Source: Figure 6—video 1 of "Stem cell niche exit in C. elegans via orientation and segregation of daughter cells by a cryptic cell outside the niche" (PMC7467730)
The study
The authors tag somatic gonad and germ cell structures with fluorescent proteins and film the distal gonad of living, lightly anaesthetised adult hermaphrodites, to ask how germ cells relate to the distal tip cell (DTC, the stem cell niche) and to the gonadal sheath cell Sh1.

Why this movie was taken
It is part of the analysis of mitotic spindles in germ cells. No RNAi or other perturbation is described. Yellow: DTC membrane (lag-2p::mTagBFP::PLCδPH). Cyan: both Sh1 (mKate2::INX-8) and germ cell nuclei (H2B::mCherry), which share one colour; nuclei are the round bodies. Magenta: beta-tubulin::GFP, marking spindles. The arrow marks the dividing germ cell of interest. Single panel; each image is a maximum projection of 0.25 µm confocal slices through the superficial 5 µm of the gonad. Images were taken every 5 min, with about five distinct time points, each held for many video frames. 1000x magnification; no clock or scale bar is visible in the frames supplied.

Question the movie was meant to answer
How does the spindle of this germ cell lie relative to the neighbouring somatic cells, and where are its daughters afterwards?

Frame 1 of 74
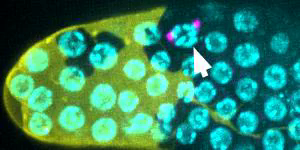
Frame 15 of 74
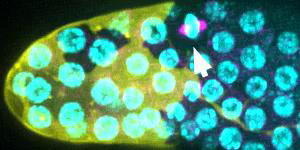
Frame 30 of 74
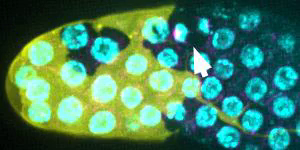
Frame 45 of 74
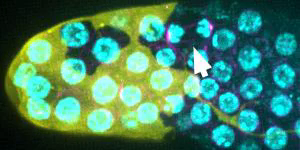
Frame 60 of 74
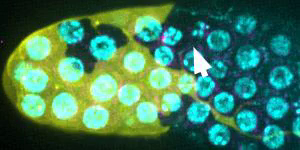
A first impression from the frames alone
Division axis is already set across the DTC border before chromosomes align, and carries through to daughter positions. Seen: at 0 min, with chromosomes still clumped, one beta-tubulin pole already faces the DTC edge and the other points proximally. The axis turns only about 12 degrees by metaphase. Chromatids then separate along it, and the daughters stay at a fixed spacing, one beside the DTC edge and one just over a nuclear diameter farther proximal. Inference: orientation may be set by centrosome position or cortical or somatic contact before prometaphase, rather than by metaphase rotation. This would be a route for niche exit by division, but chance orientation in one cell is not excluded.

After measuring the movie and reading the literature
One germ cell's spindle axis before chromosome alignment
In one dividing worm germ cell beside the stem cell niche, the line between the two spindle poles turned only about 9-13 degrees in a flattened view between the first image and chromosome alignment, but what set that line is untested and the source paper already reports that spindles at this border are oriented before division.

What could not be tested comes first. The idea that the axis is set before chromosome alignment by centrosomes or somatic contact needs pole tracking from early prophase, 3D angles, several border cells, control cells and a shifted DTC or Sh1 edge. None of these is in the files. The count is one cell, with one image before metaphase.

In that image the marked germ cell has unaligned chromosomes and a tubulin-bright pole on each side, one distal and one proximal. Five minutes later it has a metaphase plate, then it divides and the daughters stay apart. The pole axis is at 26 deg to the image axis at first and 13 deg at metaphase; daughters lie at 10-15 deg. The turn is 13 deg, with a 95% range of 4-22 deg, or 9-13 deg across pole definitions. The tissue turned by less than 1 deg. The first reader's turn is therefore real.

Several measurements go against the wider reading. The distal pole does not face the nearest visible DTC edge, which lies 41-65 deg from the axis at the start. Daughter spacing grows from 25 to 30 pixels before it holds for one interval. A turn this small would arise between random axes in a plane 15% of the time. The figure supplement has a panel that may be one step earlier, with poles nearly level, so a turn of some 25 deg could have come before the movie; this is by eye and unverified. In the Fig 7 video the chromatin orientation shifts from about 66 to -4 deg before anaphase, though its first image is an irregular mass. In the Fig 3 video one cell roughly keeps its metaphase axis (-10 deg, then -6 to -21 deg). None of the three opened movies labels poles.

The simplest explanation for this cell is the usual course of mitosis: poles on opposite sides of the nucleus define the spindle, which shortens (31 to 21 pixels, as described in PMC11706408) and turns a little. Any cause, including DTC or Sh1 contact, is untested.

The source paper (PMC7467730) reports the main point. Fig 6A marks both poles from t = 0, the text says spindle orientation was seen before division, and Fig 6C,E plots 29 border divisions. What is left is the size of the projected turn in one cell, which I did not find plotted. PMC9473689 disputes that Sh1-oriented divisions set stem cell fate. This is a published example with a small unquantified detail, not a new finding.

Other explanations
1. Somatic contact (DTC/Sh1) sets the axis before prometaphase. For: the paper's 29 interface divisions align better with the DTC-Sh1 line than with the gonad axis, and Fig 6A draws Sh1 on the proximal side of this cell. Against: the axis is 41-65 deg off the nearest visible DTC edge at 0 min, and there is no perturbation. The paper's line is not the nearest-edge line, so this does not contradict its statistic. About 20%; compatible with the best reading, so these do not sum to 100%.
2. Chance. For two random axes a turn of 13 deg or less has probability 0.15 in a plane and 0.026 in 3D; only the plane value applies to this projection. Chance alignment with the border is not excluded.
3. A larger turn missed before the movie starts or hidden by projection. For: in Fig 6 supplement 1A the panel labelled 0 min has two poles almost level (near 0 deg by eye), and the panel labelled 5 min resembles the movie's 0 min rosette. If those panels start one step earlier, the axis turned by about 25 deg beforehand. Small panels, a different projection, labels unverified; my attempt to enlarge them missed the cell. About 25%.
4. Tissue rotation. Excluded as the cause of the 0-5 min turn (0.7 deg).

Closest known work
Nearest: PMC7467730 (opened; source). Same cell and same claim that orientation precedes division. Left as new: only the size of the projected turn (9-13 deg) in this one cell.
PMC9473689 (opened, passages): Sh1 border is usually 5 or more cell diameters from the stem cell border in marker-only wild type; any Sh1-oriented divisions would not set stem cell fate. Disputes the niche-exit meaning.
PMC9467509 (opened, passages): says Sh1 associates with germ cells as they exit the niche by division, without claiming it is necessary or sufficient; no spindle timing in the passages returned.
PMC11706408 (opened, passages): tracks germline spindle pole pairs and spindle length; no orientation to the DTC in the passages returned.
PMC7486116 (opened, passages): commentary on the source.
PMC8108535 (CentTracker): tried, not in the open collection, unread; may hold spindle rotation data.
PMC4391501, PMC2930853 (abstracts only): centrosome orientation before mitosis in fly male germline stem cells, the known analogue.

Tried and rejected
Tissue rotation as cause of the turn: rejected (0.7 deg). Pole definitions: turn stays 9-13 deg. Yellow-based DTC mask misses DTC over nuclei; a red-based mask gave a similar nearest-edge direction. Nearest-edge alignment as support for contact control: not found in this cell. Chromatin shape before metaphase as an axis proxy in Fig 3 video: too weak. Matching supplement panels to movie times: unresolved. Searches for worm germ cell spindle rotation data found no open paper.

